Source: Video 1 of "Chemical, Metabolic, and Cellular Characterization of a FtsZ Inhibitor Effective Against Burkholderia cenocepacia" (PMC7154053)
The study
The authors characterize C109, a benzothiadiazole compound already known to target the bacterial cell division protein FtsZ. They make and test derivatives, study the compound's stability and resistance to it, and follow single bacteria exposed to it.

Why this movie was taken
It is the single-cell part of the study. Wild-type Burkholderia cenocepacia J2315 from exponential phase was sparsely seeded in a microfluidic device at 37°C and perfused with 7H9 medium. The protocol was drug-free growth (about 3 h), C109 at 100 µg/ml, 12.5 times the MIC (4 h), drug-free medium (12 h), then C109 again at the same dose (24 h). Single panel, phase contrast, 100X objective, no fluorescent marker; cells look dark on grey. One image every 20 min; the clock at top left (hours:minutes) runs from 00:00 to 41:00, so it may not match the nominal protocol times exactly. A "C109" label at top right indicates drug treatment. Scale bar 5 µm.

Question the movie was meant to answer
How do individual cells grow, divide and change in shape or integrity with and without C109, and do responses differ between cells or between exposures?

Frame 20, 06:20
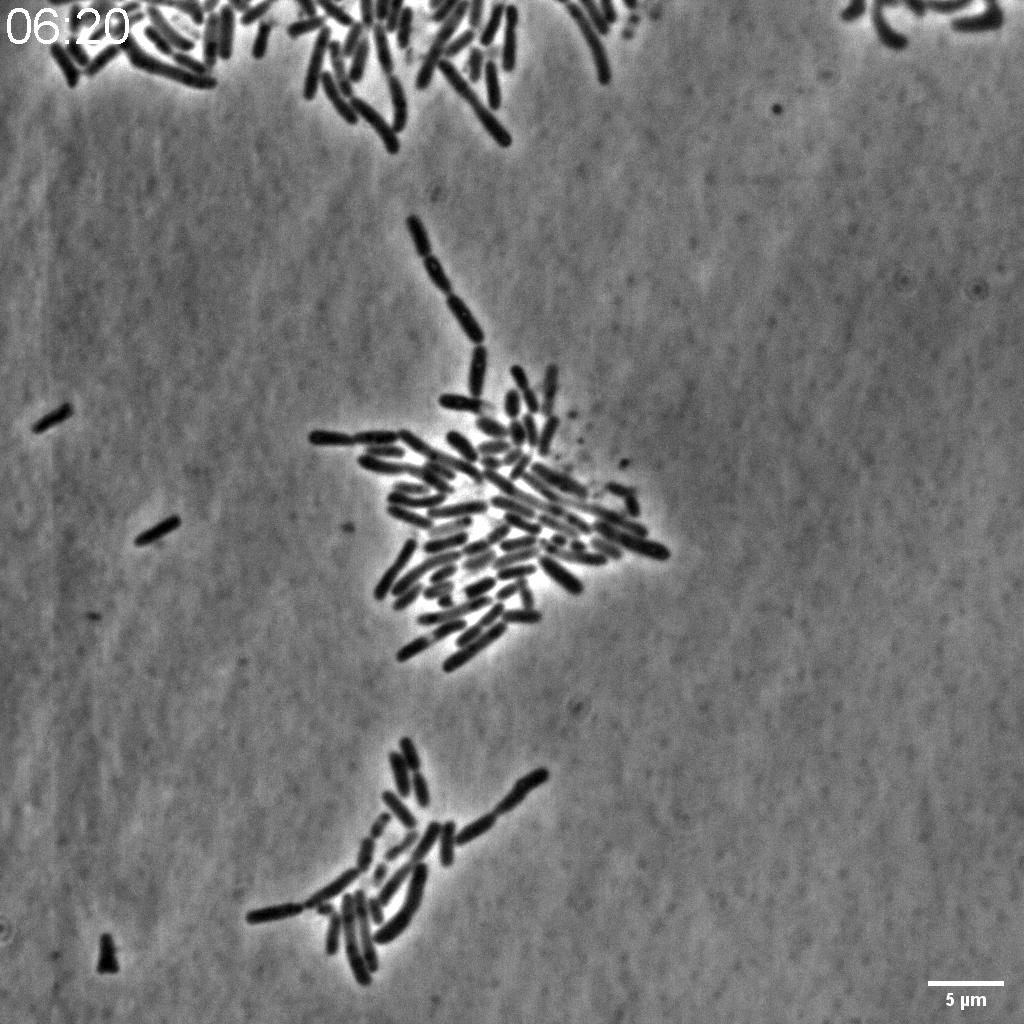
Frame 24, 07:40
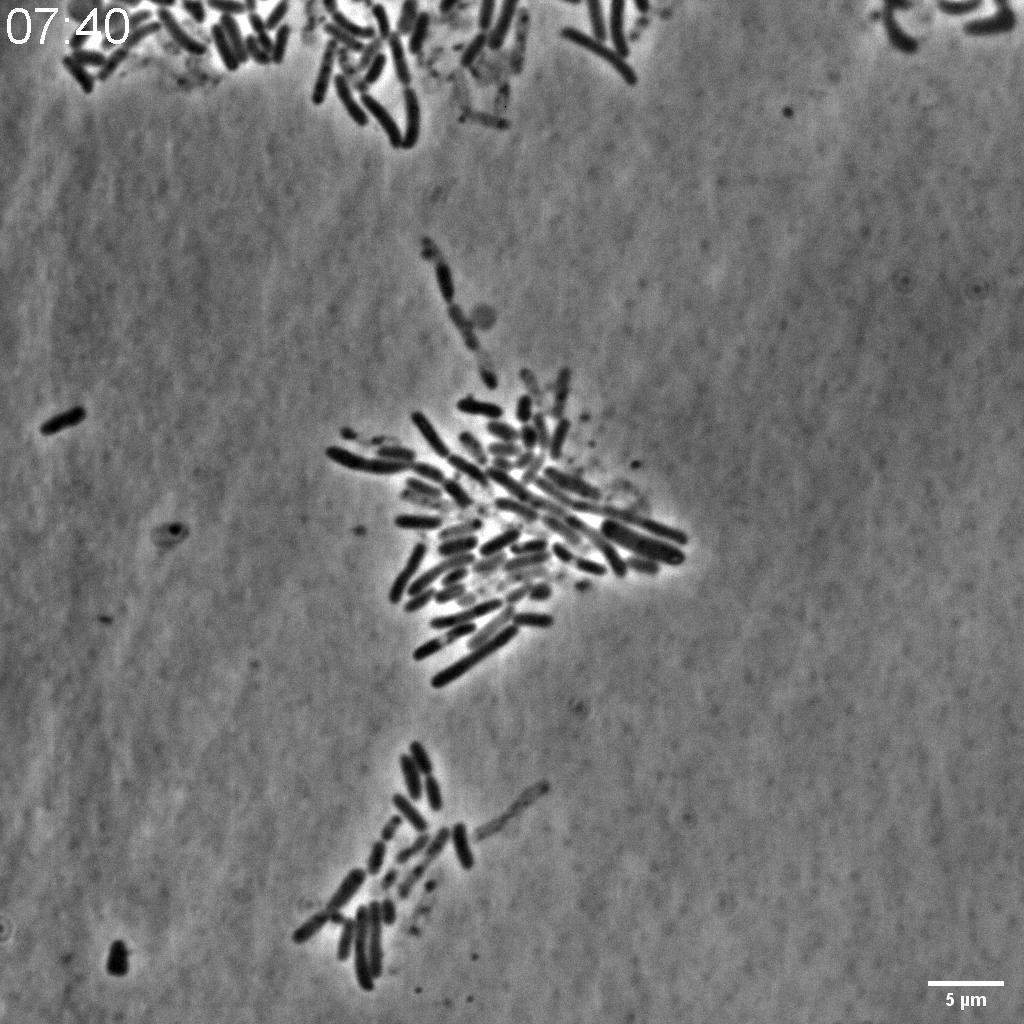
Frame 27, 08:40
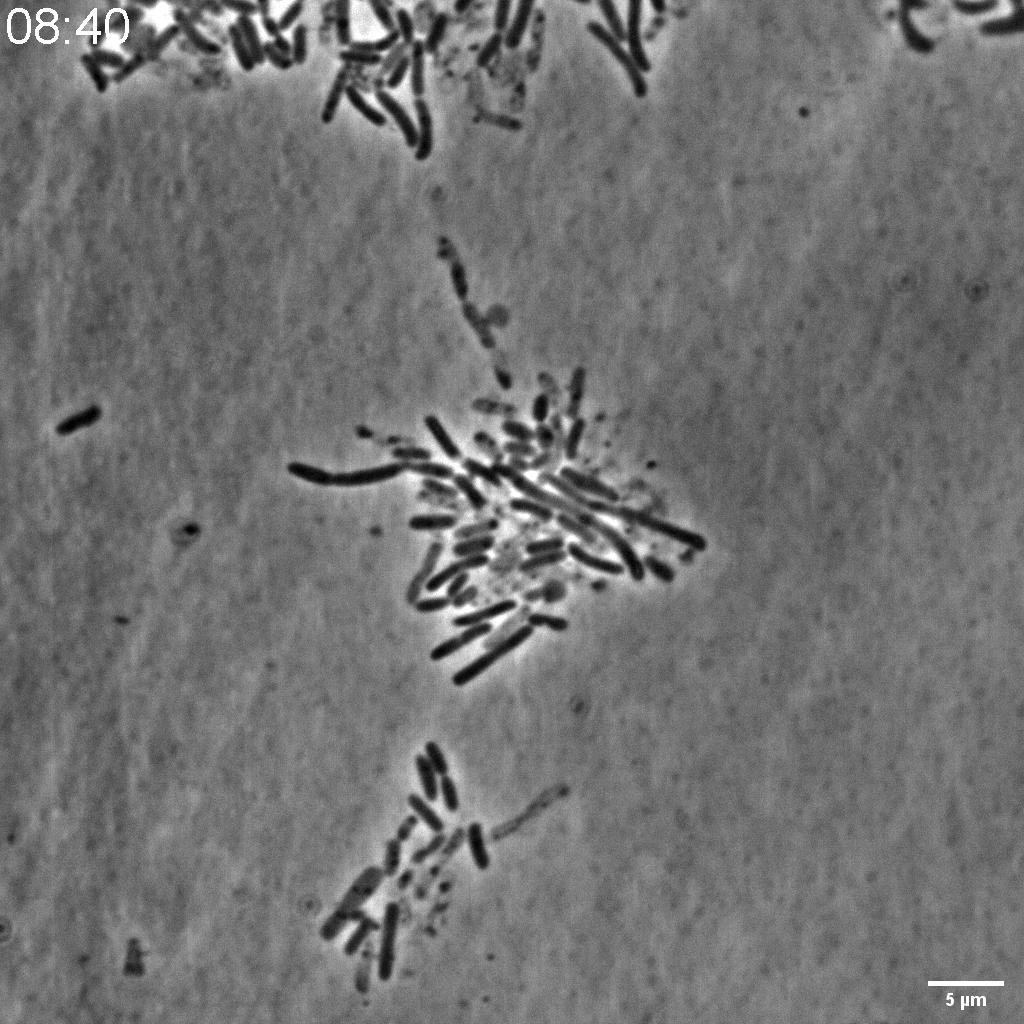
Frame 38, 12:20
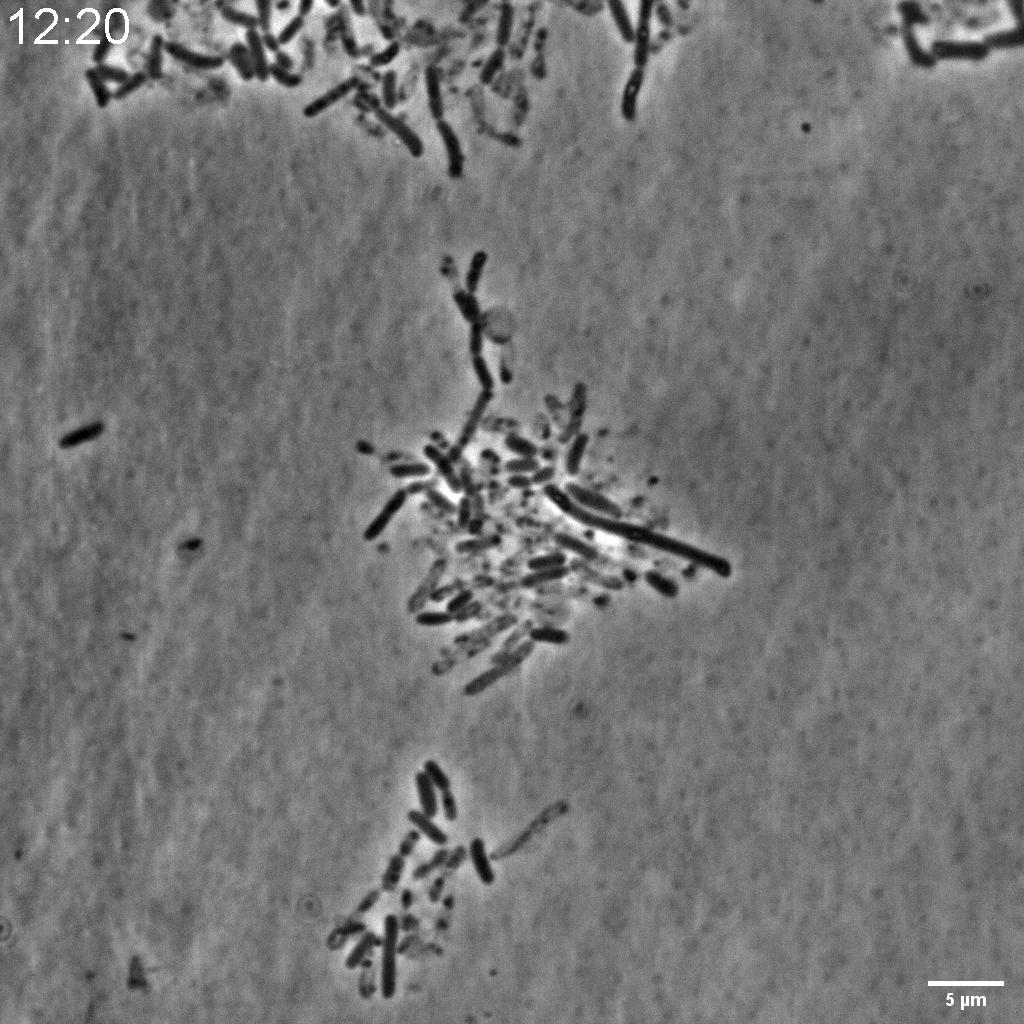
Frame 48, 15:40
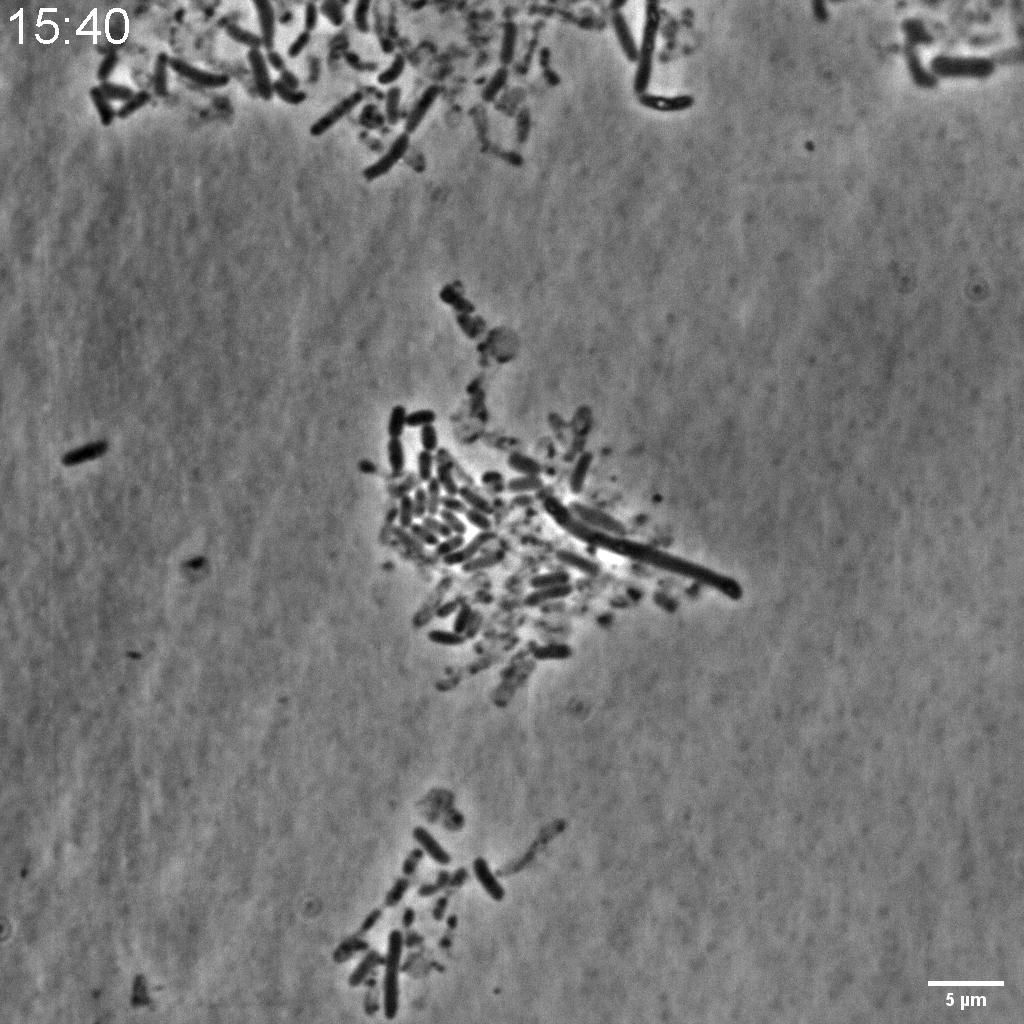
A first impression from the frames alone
Rods turn into dense spheres and then disappear within 20-40 min, resembling explosive lysis. Seen: a thickened interior rod is a dense sphere at frame 18 and gone at 19. A lone rod rounds up by 71 and is pale at 72. Spindle and oval cells stand at 78, and two very dark spheres at 85 have burst by 86. The spheres are 1.5-2 µm wide against under 1 µm for a rod, and the larger one at 85 looks bigger than a simply rounded short rod would be. Known: wall failure can produce this. In Pseudomonas aeruginosa, explosive lysis by a prophage-type endolysin also turns rods into spheres that burst within minutes, and B. cenocepacia J2315 carries prophages. Inference: some deaths could be endolysin- or prophage-driven after drug stress, rather than only passive failure of faulty septal wall. This would also fit the scattered timing among sisters. The movie cannot separate the two.

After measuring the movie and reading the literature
Some drug-treated bacteria round up before bursting
In one movie, eight Burkholderia cells that died during or after treatment with an FtsZ-blocking drug first thickened, five of them into spheres, over tens of minutes, a pace that looks slower than phage-driven explosive lysis, although the cause was not tested.

The cause of these deaths was not tested and cannot be tested here: there is no phage-deletion strain, no wall or DNA dye, one movie, and one image every 20 minutes. What can be judged is shape and pace.

The shapes are real. I followed eight dying cells, picked because they thickened. All eight show a thick, spindle or oval stage, and five reach a sphere. None was seen in drug-free frames before the first dose, though automatic search misses spheres inside packed cells. At least five other cells or filaments simply faded, so this is one way of dying, and I have no rate.

The best case is a detached rod on clear background. Its width goes from 0.88 to 1.12 to 1.58 µm over frames 69-71, and it is pale at 72 without ever being fully round. Another cell is a spindle at 78, a disc at 79 and 80, and a ghost at 81. A third rounds over 83-85 and is burst at 86. In the four cells measured cleanly, darkness, a rough guide to contents, does not fall before the pale stage. The envelope seems to hold while the rod shape is lost, which fits a slowly weakening wall followed by osmotic bursting.

Some results do not fit neatly. The largest sphere gains darkness, 147 to 273, and an attached shrinking neighbour explains only about a third. The longest-lived round body grew pale while it lasted, so it may have been leaking. Two cells did most of their rounding within a single interval, so that step may have been quick. Frame 18 leaves no clear ghost.

The phage idea is possible but unsupported. In Pseudomonas aeruginosa, rods round up in under ten seconds and 86% of round cells last less than a minute (PMC4834629); half-rounded shapes in eight of eight cells would then be surprising. Yet some Pseudomonas round cells last longer, J2315 has prophages, and strain H111 lyses through prophage endolysins under mitomycin C (PMC10710452). Scattered timing proves neither, since wall drugs also give variable lysis times (PMC7364477).

The source paper reports lysis and a two-fold area rise and links it to septal wall synthesis; Figs 5-7, the time-lapse text and the supplement passages do not describe spheres. The nearest known result is spheroplasts followed by lysis in Burkholderia pseudomallei under beta-lactams. What remains new is small: some J2315 cells do something similar around C109 treatment.

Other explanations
(a) Prophage or tailocin endolysin, about 12%. Seen against: intermediate shapes in 8 of 8 cells, round bodies in two or more frames in 4 of 8 (one of those pale), whereas P. aeruginosa goes rod to round in <5-10 s and 86% of round cells last <60 s. Not decisive: some P. aeruginosa round cells live much longer, and a thickened rod could precede a fast final step. For: J2315 carries prophages; strain H111 lyses through prophage endolysins under mitomycin C; C109 has a nitro group the source calls potentially genotoxic; sisters die at scattered times. Untested here.
(b) Rod standing on end: under 3% for isolated cells, because the sphere is nearly twice the rod width and a swollen ghost remains (lone rod); not strictly excluded for frame 18, though its rod thickened first.
(c) Contents flowing from an unseparated daughter: plausible for E3 only (1 of 8), covers about a third of the gain.
(d) Washed away rather than lysed: possible for frame 18 (no clear ghost); not for E1, E3, E4 and the lone cell, which leave ghosts.
(e) Focus artefact: neighbours stay sharp; rejected.
(f) Other or mixed causes, including an off-target C109 effect on side-wall synthesis: about 15%.

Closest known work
Nearest: PMC7364477 (opened by keyword): B. pseudomallei forms spheroplasts and then lyses at variable times under beta-lactams; same genus and sequence, different drug target.
PMC4401780 (opened by keyword): wall inhibitors turn V. cholerae, and meropenem turns P. aeruginosa, into spheres through blebs and, in V. cholerae, the cell's own endopeptidases; those V. cholerae spheres survive, these burst.
PMC4834629 (opened by keyword): P. aeruginosa explosive lysis by Lys; same order of shapes, mostly seconds.
PMC10710452 (opened): H111 lysis under mitomycin C needs prophage endolysins; same species, different strain and drug. It already holds the reader's genetic test in a sister strain.
PMC6256756 (opened by keyword): C109 hits FtsZ and causes filaments in B. cenocepacia; no spheres in passages read.
PMC4525489 (opened by keyword): C109 bactericidal; no morphology in passages read.
PMC6024312 (opened by keyword): J2315 prophages.
LEFT AS NEW: only that some C109-treated B. cenocepacia J2315 cells (8 followed) thicken or round up before lysis.

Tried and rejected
Wide-blob search finds isolated spheres but also ghosts and clumps and misses frame 18, so no rate is given. Revolution volumes at three thresholds differ up to two-fold, and bg-30 merges neighbours, so no volume is claimed. Profile widths for the interior body and the frame-18 rod were inconsistent and dropped; the paling of the interior body from the same call is kept because it counts against it. Not done: a full tally of deaths by shape. Rod or filament deaths seen as examples: upper right rod 78-79, long upper filament 79-80 (with a pale bleb), left filament 81-82, E1's sister 80-81, inner rods 77-78.

